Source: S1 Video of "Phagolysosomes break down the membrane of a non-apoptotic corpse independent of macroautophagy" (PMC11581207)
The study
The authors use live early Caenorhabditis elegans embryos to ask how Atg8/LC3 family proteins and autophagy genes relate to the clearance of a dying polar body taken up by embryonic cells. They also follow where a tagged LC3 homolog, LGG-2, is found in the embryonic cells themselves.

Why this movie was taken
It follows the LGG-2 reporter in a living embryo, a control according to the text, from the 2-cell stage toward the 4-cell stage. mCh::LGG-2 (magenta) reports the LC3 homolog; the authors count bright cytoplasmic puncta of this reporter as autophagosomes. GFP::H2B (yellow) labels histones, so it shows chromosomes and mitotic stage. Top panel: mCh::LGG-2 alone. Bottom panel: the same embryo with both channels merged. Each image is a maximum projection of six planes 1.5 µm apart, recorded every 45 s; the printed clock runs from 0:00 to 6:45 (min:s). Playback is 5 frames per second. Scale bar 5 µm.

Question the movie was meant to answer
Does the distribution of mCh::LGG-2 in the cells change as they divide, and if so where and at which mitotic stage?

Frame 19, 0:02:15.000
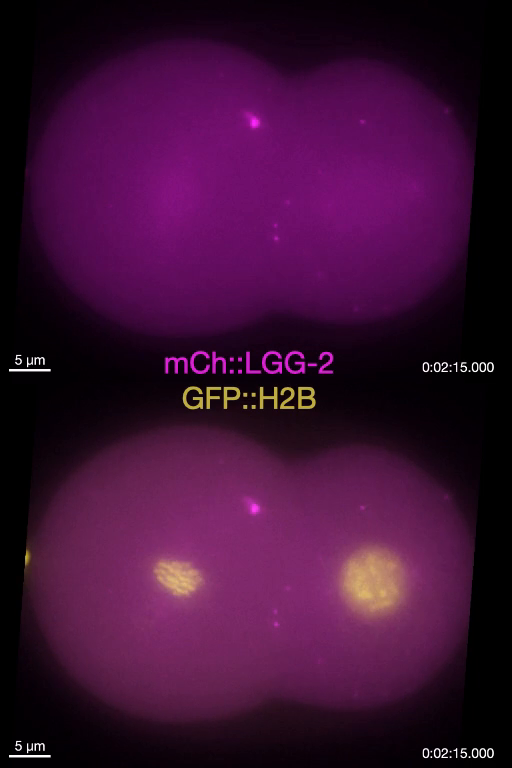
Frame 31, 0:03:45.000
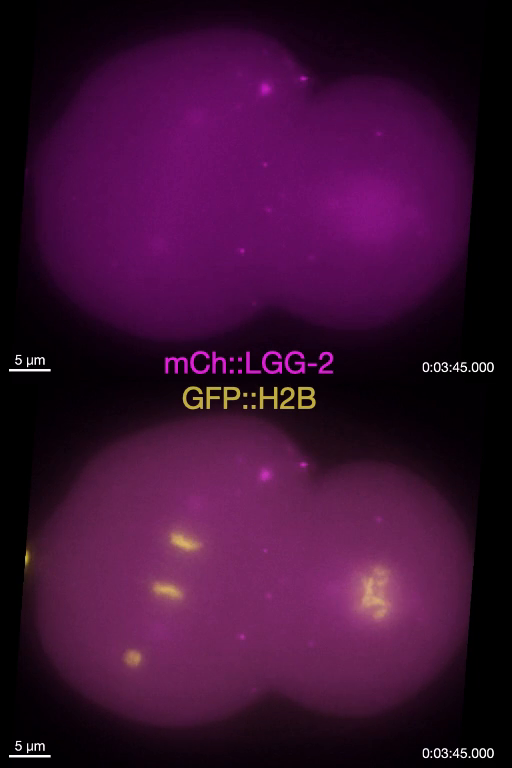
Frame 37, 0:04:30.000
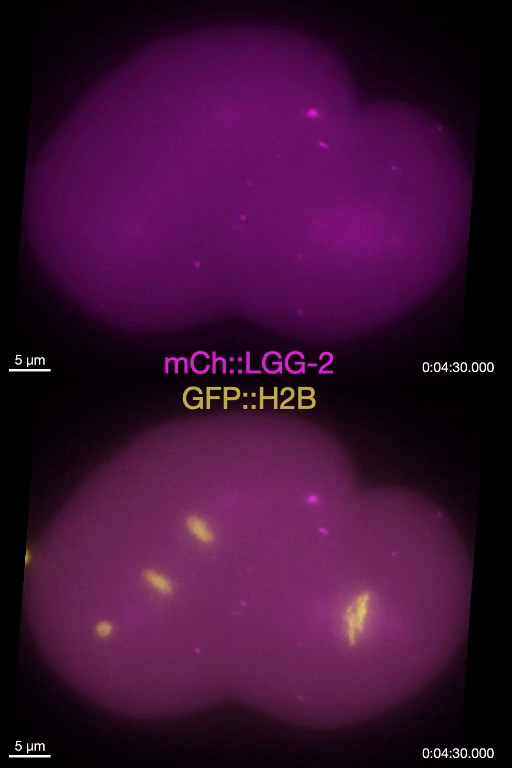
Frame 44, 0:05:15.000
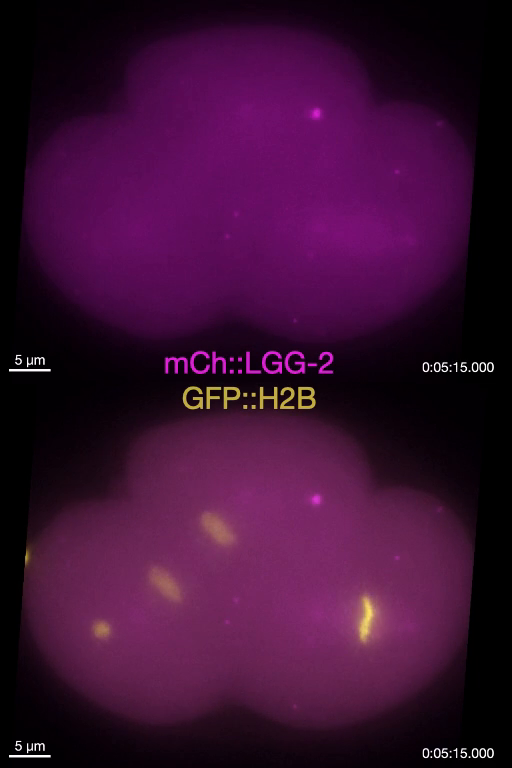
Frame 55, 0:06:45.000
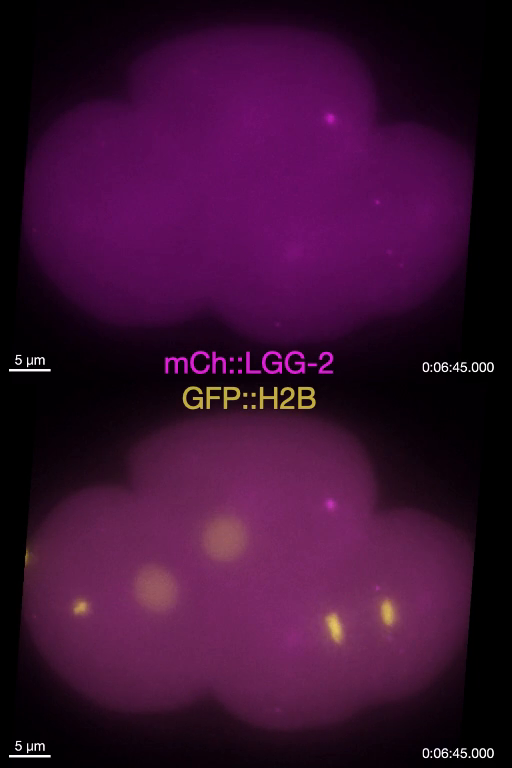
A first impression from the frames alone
LGG-2 marks the spindle poles, and in P1 it does so before the nucleus opens. Seen: two faint foci flank the intact P1 nucleus at 2:15–3:00, cap the metaphase spindle at 5:15 and move apart with it at 6:00–6:45. AB shows an equivalent pair at 3:45–4:30 that fades in telophase. The background offers no reason for an autophagy protein to sit there. The foci precede the chromosomal zone's main rise, so two mechanisms may act: recruitment to centrosomes or the membrane around them, and later retention in the spindle region. That split is inference. The foci are weak and no pole marker is present.

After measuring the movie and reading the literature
Autophagy protein LGG-2 marks the spindle poles
In one two-cell worm embryo a tagged autophagy protein gathers weakly at both spindle ends in both cells, as the source paper already says of centrosomes; in only one of the two cells was it seen there before the nucleus opened.

Two limits come first. Foci before nuclear opening were seen in one of two cells, and no pole marker or free mCherry control exists, so neither the structure nor the cause is tested.

A worm LC3 protein, LGG-2, is normally scored as bright dots taken to be autophagosomes. The reader also saw faint paired foci at the spindle ends. They are real, in 2 of 2 cells of this one embryo. Against rotated pairs given the same search freedom, the P1 pair stands out at 7 of 8 times tested (2:15-6:45) and the AB pair at 5 of 5 (3:00-6:00), though AB at 5:15 is marginal. P1 at 1:30 fails. In P1 the separation stays near 10-11 µm until metaphase and reaches 16 µm at 6:45. The foci are about twice as wide as the bright dots. Anaphase chromosomes leave no mark in the LGG-2 panel, so this is not bleed-through.

Loss of free histone dates nuclear opening. In P1 it falls between 3:00 and 3:45, together with the main nuclear rise of LGG-2 from 1.19 to 1.33 of cytoplasm; the foci at 2:15 and 3:00 come earlier. In AB opening falls between 0:45 and 1:30, yet no pair exceeds chance until 3:00. The reader limited the early timing to P1, and that holds; as a general rule it is unsupported. Weak AB foci may have been missed, and a small opening near the centrosome would escape this measure.

Enrichment at or around centrosomes is the best reading of position. Binding to the centrosome, nearby membrane, and filling of an organelle-poor zone all remain possible. Dextran also gathers in the worm spindle region. Human GABARAP sits on pericentriolar material, but less at mitotic poles. The authors report centrosomal LGG-2 in autophagy mutants, which argues against autophagosome membrane. The two-step mechanism is untested.

The finding is in the source paper. The Methods leave out "larger and dimmer" puncta flanking dividing nuclei as apparent centrosomes; the Results place LGG-2 on centrosomes in early mitosis in mutants; the Fig 6 legend and this video's legend name centrosomes. Fig 6C plots only the nucleus. All seven main figures were opened with S1 Table. What remains unreported is the order of pole signal and nuclear opening, seen here in one P1 cell and not in AB. No other movie can repeat it, and searches found no other report of Atg8 at worm centrosomes. Interest is low.

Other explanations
1. General soluble-protein enrichment in an organelle-poor zone around the centrosome. About 0.35 as the main cause. For: contrast of a few percent; injected dextran also gathers in the worm spindle region (PMC9273622); authors discuss soluble LGG-2. Against: compact foci, in P1 before opening. Untested: no free mCherry strain in S1 Table.
2. Specific binding to pericentriolar material. About 0.4. For: human GABARAP does so (PMC5526835). Against: the same paper finds much less at spindle poles in mitotic cells and poor PCM1 binding to LC3A/LC3B, the family of LGG-2.
3. ER or vesicle membrane at the pole carrying lipidated LGG-2. About 0.15. For: membrane gathers at worm spindle poles (established knowledge). Against: authors report centrosomal LGG-2 in atg-9 and atg-16.2 mutants.
4. Chance pairs of autophagosomes. Below 0.03 for the 7 P1 and first 3 AB times; not excluded for P1 at 1:30 (2 of 27 null pairs as strong).
5. Bleed-through or display scaling. Below 0.03; anaphase chromosomes are absent from the LGG-2 panel.

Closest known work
Nearest: PMC11581207 (source, opened): same protein, cells and place, stated in words. Left as new: only the timing in one P1 cell.
PMC11212964 (its preprint, opened by passages): same centrosome statements.
PMC5526835 (opened by passages): human GABARAP on pericentriolar material through PCM1; other paralogue, and much less at mitotic spindle poles.
PMC9273622 (opened by passages): dynein regulators and dextran gather in the worm spindle region around nuclear opening, timed by loss of free histone as here; no LGG-2.
PMC5087666 and PMC10338037 (opened by passages): worm LGG proteins; no centrosomal LGG-2 in the passages returned.
Not opened, search listing only: PMC4691241 (GABARAP on the pericentriolar matrix) and PMC2843706 (nuclear EGFP-LC3).

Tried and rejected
A general peak filter mixed poles with autophagosomes and embryo edges. The first rotated-pair null (0 of 27 at 8 times) compared chosen peaks with unchosen points and was too generous; the search-matched null replaced it and removed P1 at 1:30. The first nucleus/cytoplasm ratio used a ring affected by the cell edge and was replaced. The claim that foci precede opening in general was tested in AB and not supported. P1 pair search at 0:45 gave a high score (8.8), but bright puncta next to the nucleus account for it; not used. Searches for Atg8 at C. elegans centrosomes found only the source paper and preprint; the earlier tubulin-accumulation paper was not returned.

